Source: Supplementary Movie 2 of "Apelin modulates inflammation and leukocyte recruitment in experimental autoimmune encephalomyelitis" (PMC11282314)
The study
The authors test how the peptide apelin (its active form, A13) and its receptor APJ/Aplnr on endothelial cells affect inflammation and immune cell traffic, using a mouse model of multiple sclerosis and cultured human endothelial cells.

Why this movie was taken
It is one of four matching flow-chamber movies (tdTomato control or APJ-GFP endothelial cells, each with or without A13). Here a monolayer of human umbilical vein endothelial cells (HUVECs) expressing APJ-GFP, without A13 (frame label "APJ GFP Control"; the methods give DMSO as vehicle), was pretreated with LPS for 4 h to mimic inflammation. Human CD4+ T cells from blood were injected upstream under flow (0.8 dyn/cm²). Single phase-contrast panel, 10x objective; GFP and the T cell dye are not shown. In the authors' analysis, T cells on top of the monolayer appear white and those that have crossed it appear black. The printed clock runs from 00:00 to 19:19 (apparently min:s), about 21 s per frame on average. Scale bar 100 µm.

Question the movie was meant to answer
How do T cells behave on an APJ-expressing endothelial monolayer under flow, in terms of attachment, crawling and crossing?

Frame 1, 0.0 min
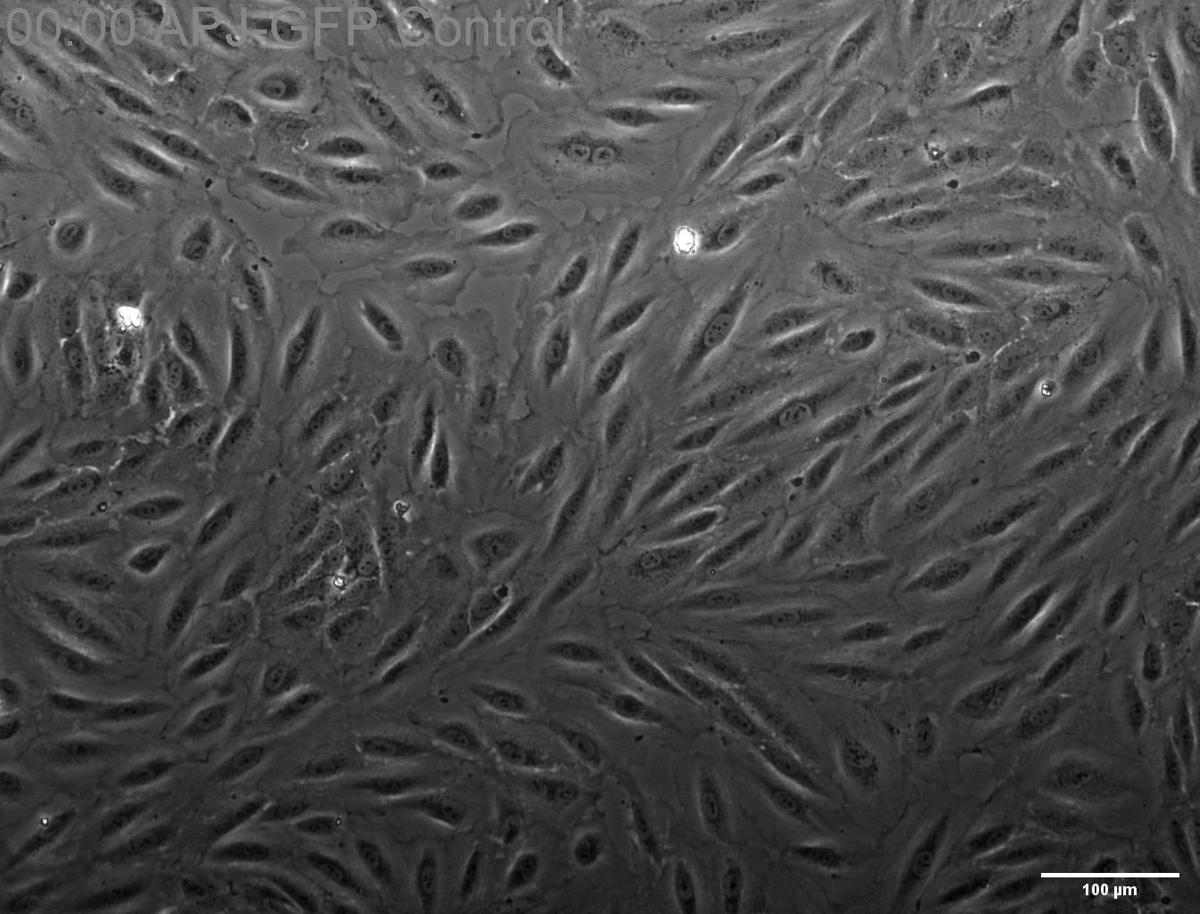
The endothelial sheet is at its starting point, inflamed by LPS but with few, if any, T cells on it yet. HUVECs stand in for the lining of a small vein. In such cells, LPS acts through TLR4 and NF-κB to raise E-selectin, VCAM-1 and ICAM-1. From other work, flowing T cells are slowed by selectins and VLA-4 binding to VCAM-1, arrest once chemokines activate their integrins, crawl using LFA-1 on ICAM-1, and squeeze through, mostly at endothelial junctions. The gentle shear here lets cells be captured while washing away weakly held ones. This chamber tests how far T cells get through that sequence on endothelium carrying APJ without added A13, so it is the baseline for the peptide-treated partner movie.

The HUVECs are spread and mostly spindle-shaped, aligned with neighbours in local swirls rather than along one common axis, so flow has not imposed an orientation. The sheet is nearly confluent, but smooth cell-free gaps remain in its upper left part, where T cells could reach the substrate without crossing a junction. The few bright, rounded or irregular bodies are probably dying endothelial cells or debris; an early T cell among the smaller ones cannot be excluded. Arrest, crawling and crossing cannot be judged from one frame.

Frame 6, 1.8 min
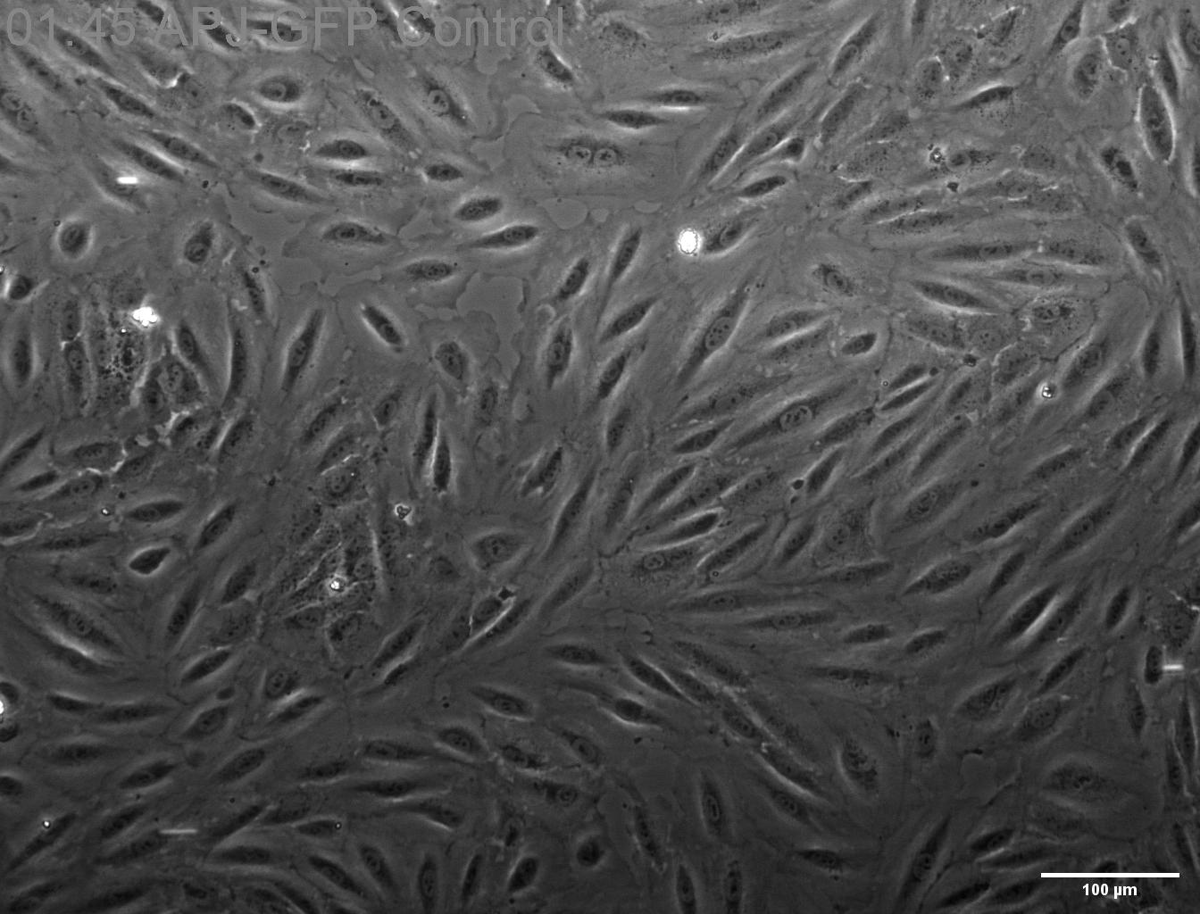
The first T cells are probably just now reaching the endothelium, and none has clearly been captured. Until 1.4 min the surface shows no convincing new arrivals. At 1.8 min three short, parallel streaks appear over separate parts of the sheet, as expected for cells carried by flow while the camera exposes. Each is roughly 15 to 25 µm long, more than a T cell's diameter, so these cells are not firmly arrested. Whether they are rolling on selectins or VCAM-1, or just passing freely above the surface, cannot be told from one frame.

The streaks give the flow axis. The bright clump on the left has slid about 10 µm along it, toward the right, while its endothelial neighbours stayed put; it is probably loosely held debris dragged by shear, which suggests left-to-right flow. A bright body newly evident at the left edge could be an early adherent T cell or debris. The HUVECs and their gaps are essentially unchanged, so the sheet withstands this shear.

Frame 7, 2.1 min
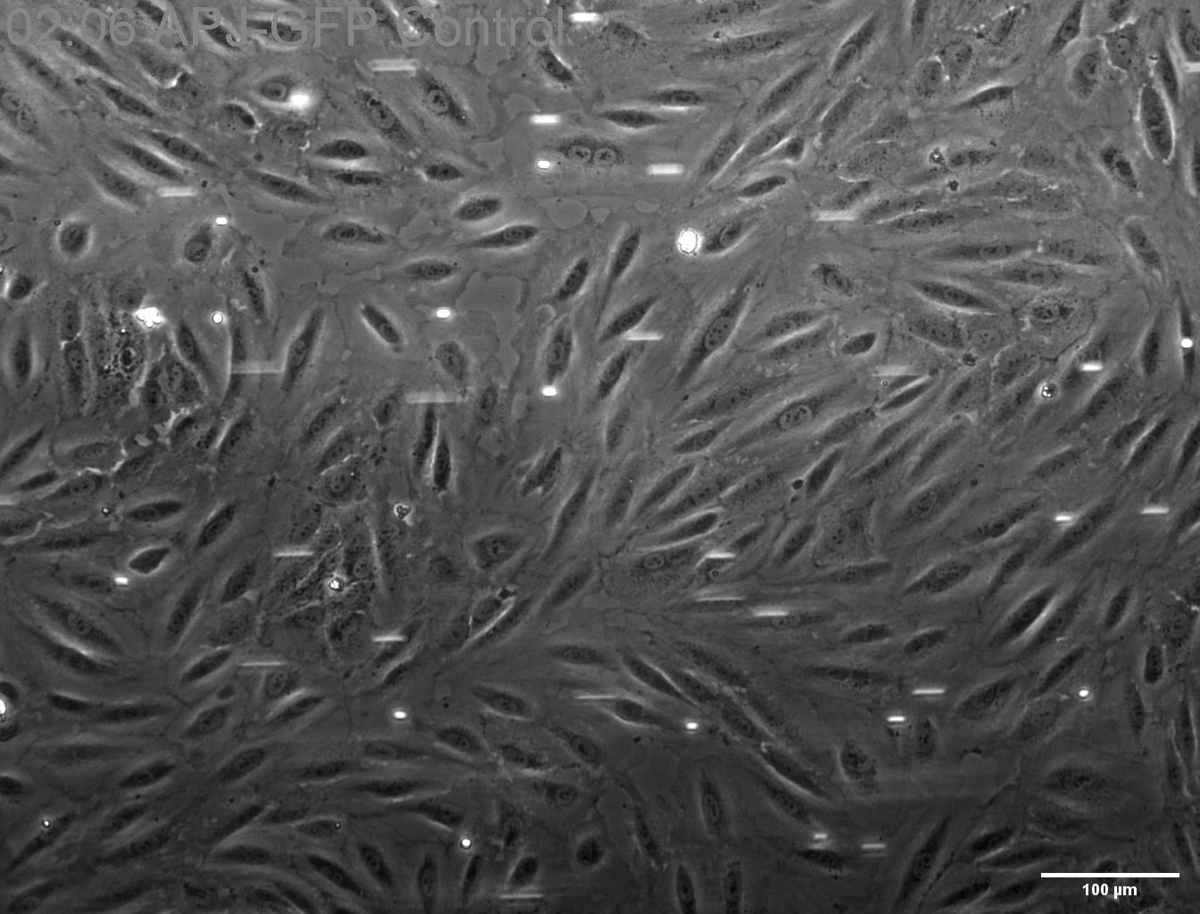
The T cell bolus has now reached the endothelium, and the first cells are slowing or stopping on it. Dozens of T cells appear where the last frame had three streaks. None of those three cells remains in place, so they either passed through or moved on.

The newcomers span a range of speeds. Faint, blurred streaks up to about 35 µm long are probably cells carried freely above the focal plane, where laminar flow is faster. Shorter, brighter dashes fit cells near the surface, slowed by the wall or by brief bonds to selectins or VCAM-1. About ten are compact, nearly round bodies roughly 10 µm across, which barely moved during the exposure. These are candidates for capture, but only staying put in later frames would show integrin-mediated arrest rather than slow rolling.

All candidates are still bright and rounded, with no sign of spreading, crawling or crossing. They are scattered across the sheet, with no clear preference for its gaps. The HUVECs have not visibly responded.

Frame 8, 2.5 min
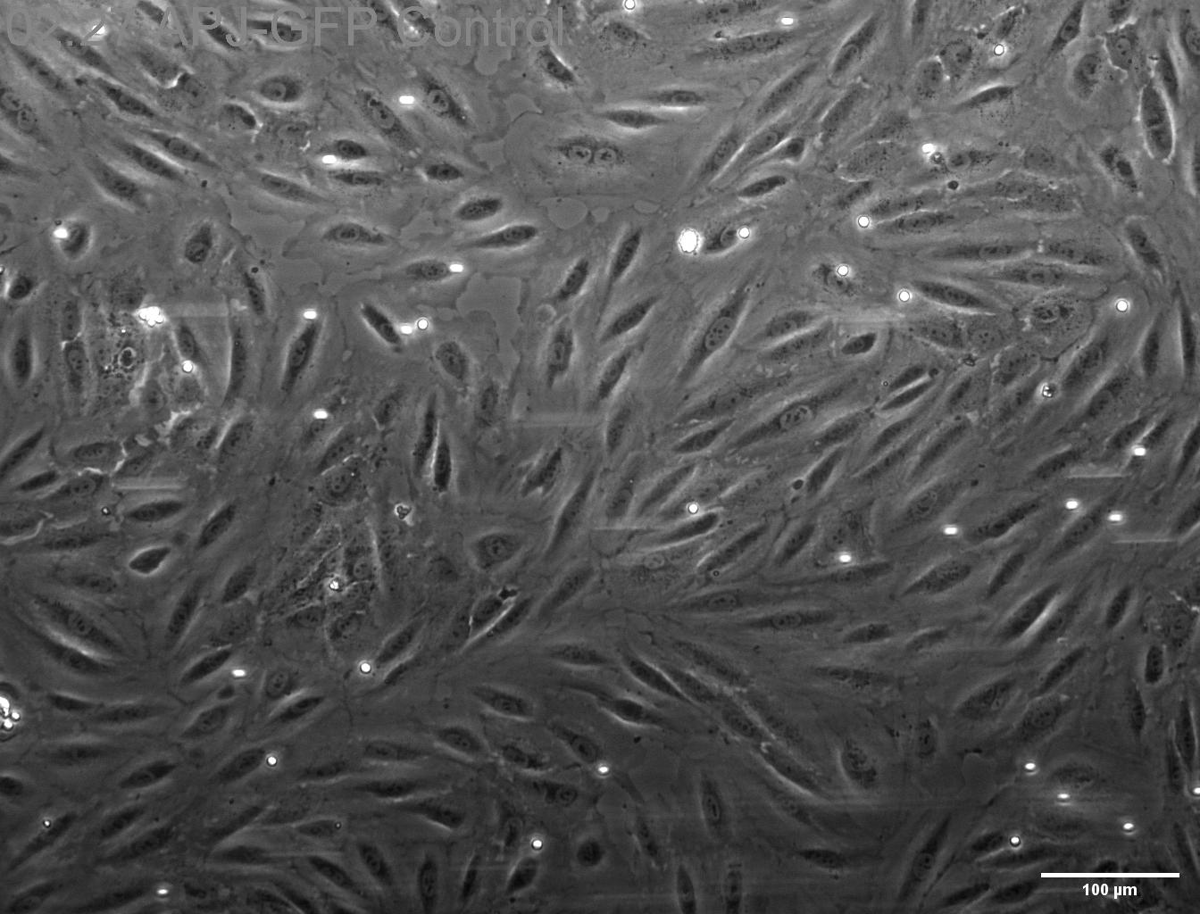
More T cells are now being slowed at the inflamed endothelium, but the first contacts did not hold. None of the compact candidates from 2.1 min is still in place about 21 s later, so they rolled on or detached rather than arresting. That is typical of brief, reversible bonds, probably selectin or VLA-4–VCAM-1, before integrins are fully activated.

A new set has replaced them: about fifteen nearly round T cells, while many others near the surface leave only short dashes, barely longer than a cell. The faint, out-of-focus cells still leave streaks of roughly 35 to 55 µm, no shorter than before. A general drop in flow is therefore unlikely, and adhesive braking at the surface is the better explanation, though cells settling into the slow layer near the wall may contribute.

The slowed cells lie mostly over HUVECs rather than in the gaps. All stay bright and rounded, with no visible spreading or crossing, and the sheet itself is unchanged.

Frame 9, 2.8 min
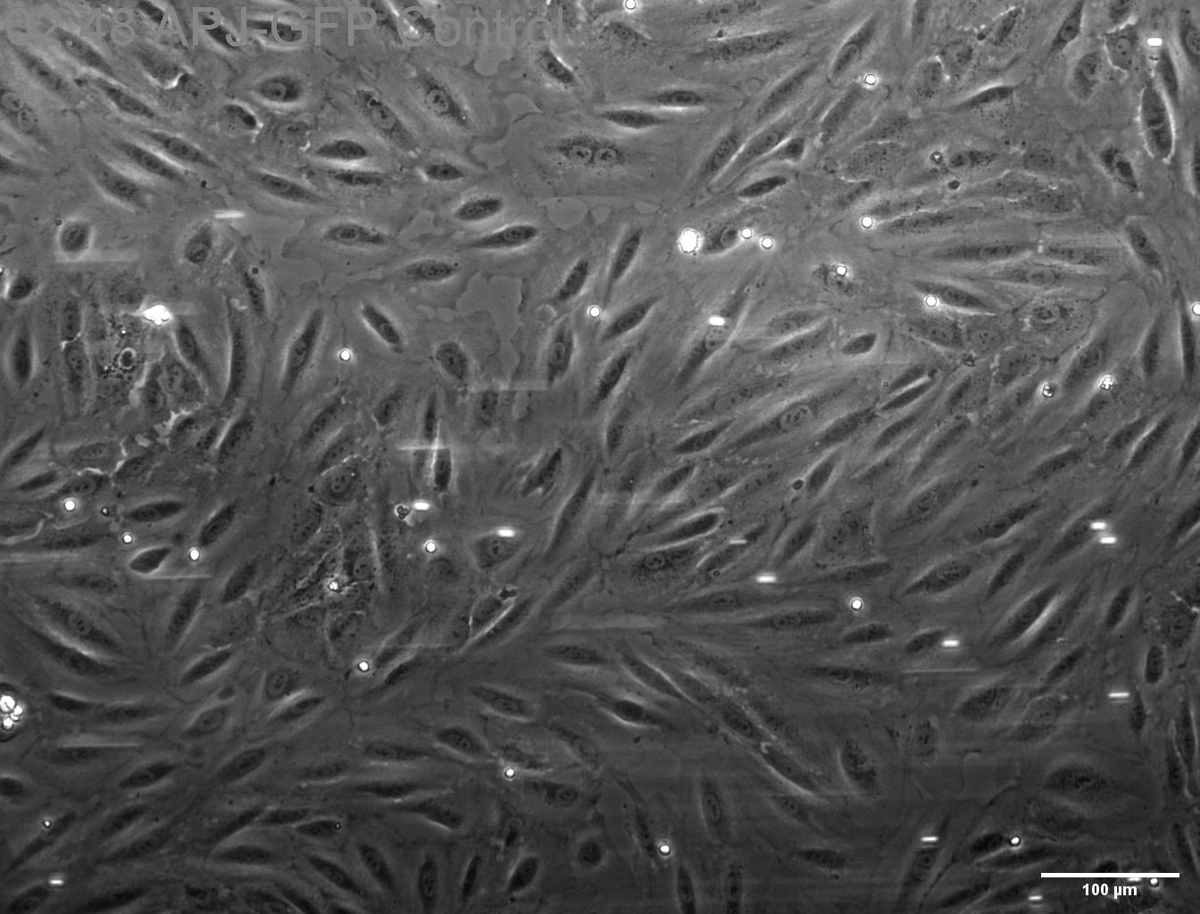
The inflamed endothelium has now made its first captures that last. At least five round T cells from 2.5 min are still within about 2 µm of where they were 21 s later, while free-flowing cells keep streaking past. Holding against shear this long suggests firm arrest, probably by VLA-4 on VCAM-1 and LFA-1 on ICAM-1 after chemokine activation, although the receptors are not visible and a long pause in rolling is still possible.

Capture remains inefficient, because more than half of the earlier compact cells are gone from their places. One candidate lies about 20 µm downstream of a vacated spot, which would fit slow rolling, but its identity is uncertain. New round cells have appeared, one close beside a held cell; help from that neighbour is possible, but chance is as likely.

The held cells sit over HUVECs. They remain bright and rounded, so arrest has not yet led to visible spreading, crawling or crossing. The sheet is unchanged.

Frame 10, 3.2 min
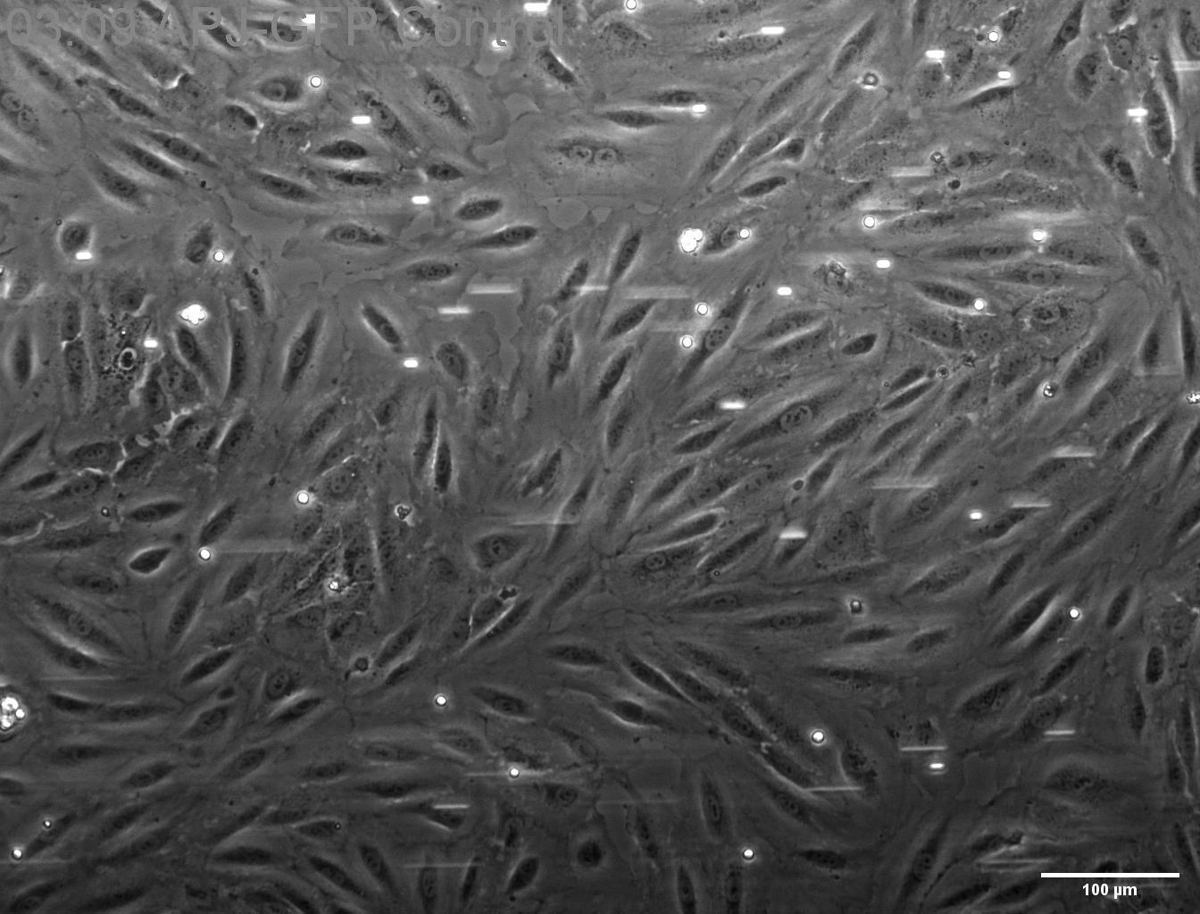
The first held T cells may now be flattening onto the endothelium. At least three stay within a few µm of their earlier positions but have turned from bright, round bodies to grey or dark ones with thin bright rims. Losing the round profile would dim the phase halo, as expected when integrin engagement drives actin-based spreading. This is probably the start of polarization rather than completed crossing: diapedesis usually takes minutes, and these cells have been in place only briefly. A dark endothelial remnant exposed by a departing T cell is another possibility.

Other captures remain reversible. A few cells stay bright and nearly stationary, and one now lies about 8 µm downstream, fitting slow rolling or slippage, while many others have left, including one of the close pair. New round cells and dashes keep arriving. The loose clump has slid another 27 µm, further supporting left-to-right shear, yet the HUVECs hold their shape and place.

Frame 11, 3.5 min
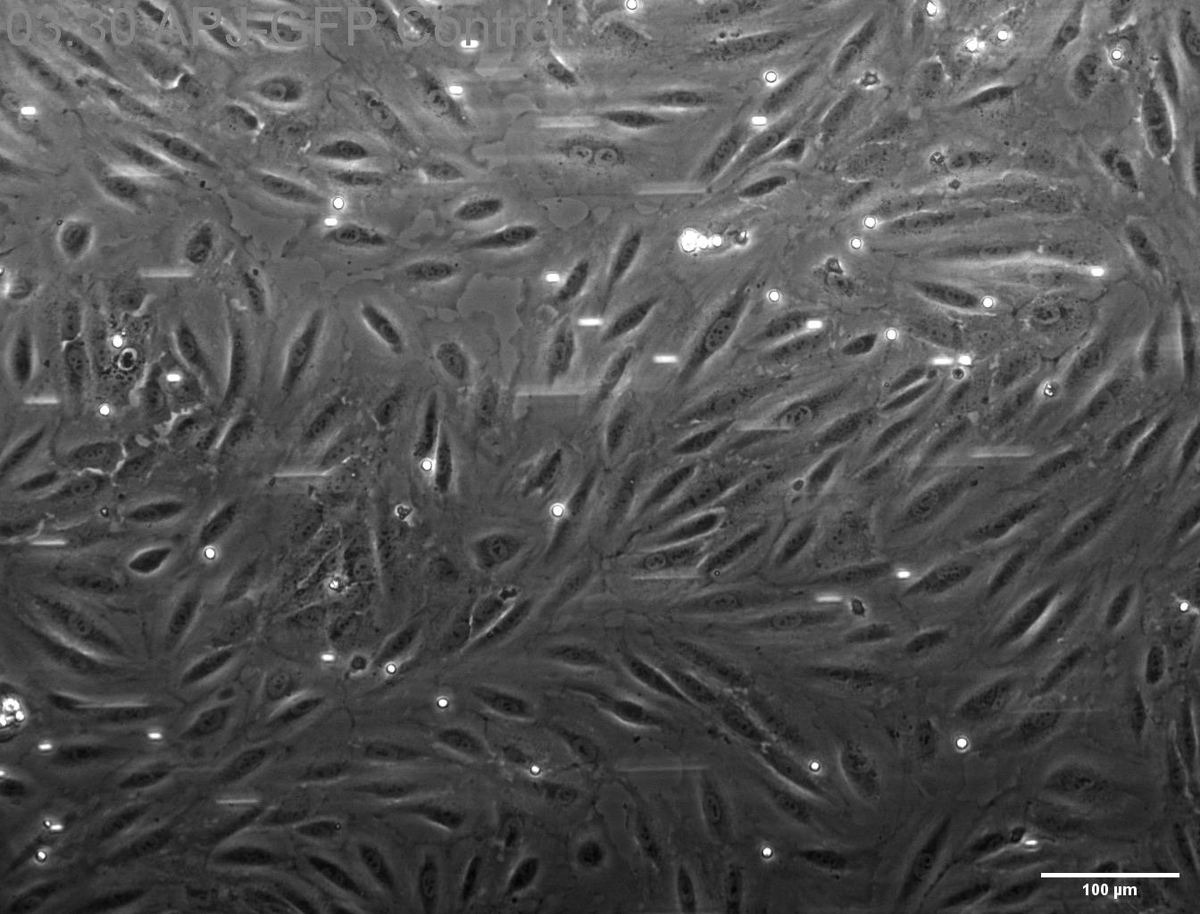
The inflamed endothelium is now holding T cells in graded states, from firm arrest to slow downstream travel. At least three round cells stay within about 3 µm of their earlier places. Three others appear 4 to 7 µm downstream and another three 14 to 17 µm, although matching cells across 21 s is uncertain. The larger shifts, about 0.7 µm/s, are faster than typical T cell crawling and the cells remain round, so slow rolling or slipping on VCAM-1 or selectins is more likely.

Further along, one round cell beside the persistent bright clump has turned mostly grey in place, probably as integrin-driven spreading dims its halo. Two round bodies now line up between it and the clump, either newly caught T cells or pieces of the clump. Earlier grey candidates mostly remain, and some look more irregular, which fits polarization but does not show crossing.

Many other captures failed, and shear has carried off the sliding clump. The HUVEC sheet is unchanged.

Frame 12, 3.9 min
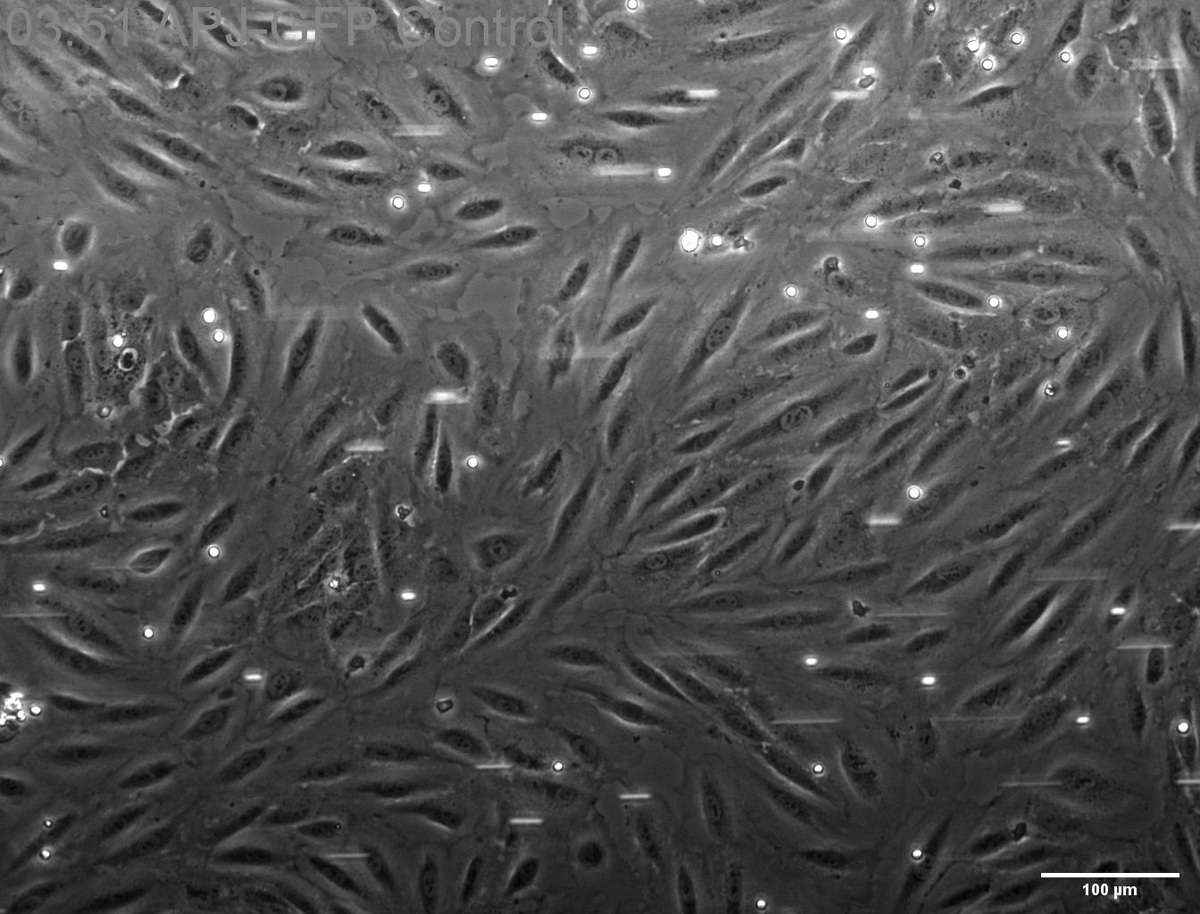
More captured T cells are probably passing from round arrest into spreading on the endothelium. One, bright and round at 3.5 min, is now grey and thin-rimmed within about 2 µm of the same place. Another, beside an already dark cell, seems to have become dark and irregular, although a passing streak overlapped it earlier. The authors read black cells as crossed, but a change within 21 s is more likely integrin-driven flattening, so crossing remains unproven.

Adhesion strength still varies. At least four round cells held within about 4 µm, while two or three probable matches moved 10 to 16 µm downstream and stayed round, fitting slow rolling or slippage. Several others have vanished from their places. Of the two bodies beside the bright clump, one has left and the other stayed, so shear removed only the weaker attachment. New round cells, including a close pair, keep arriving, and the HUVEC sheet remains unchanged.

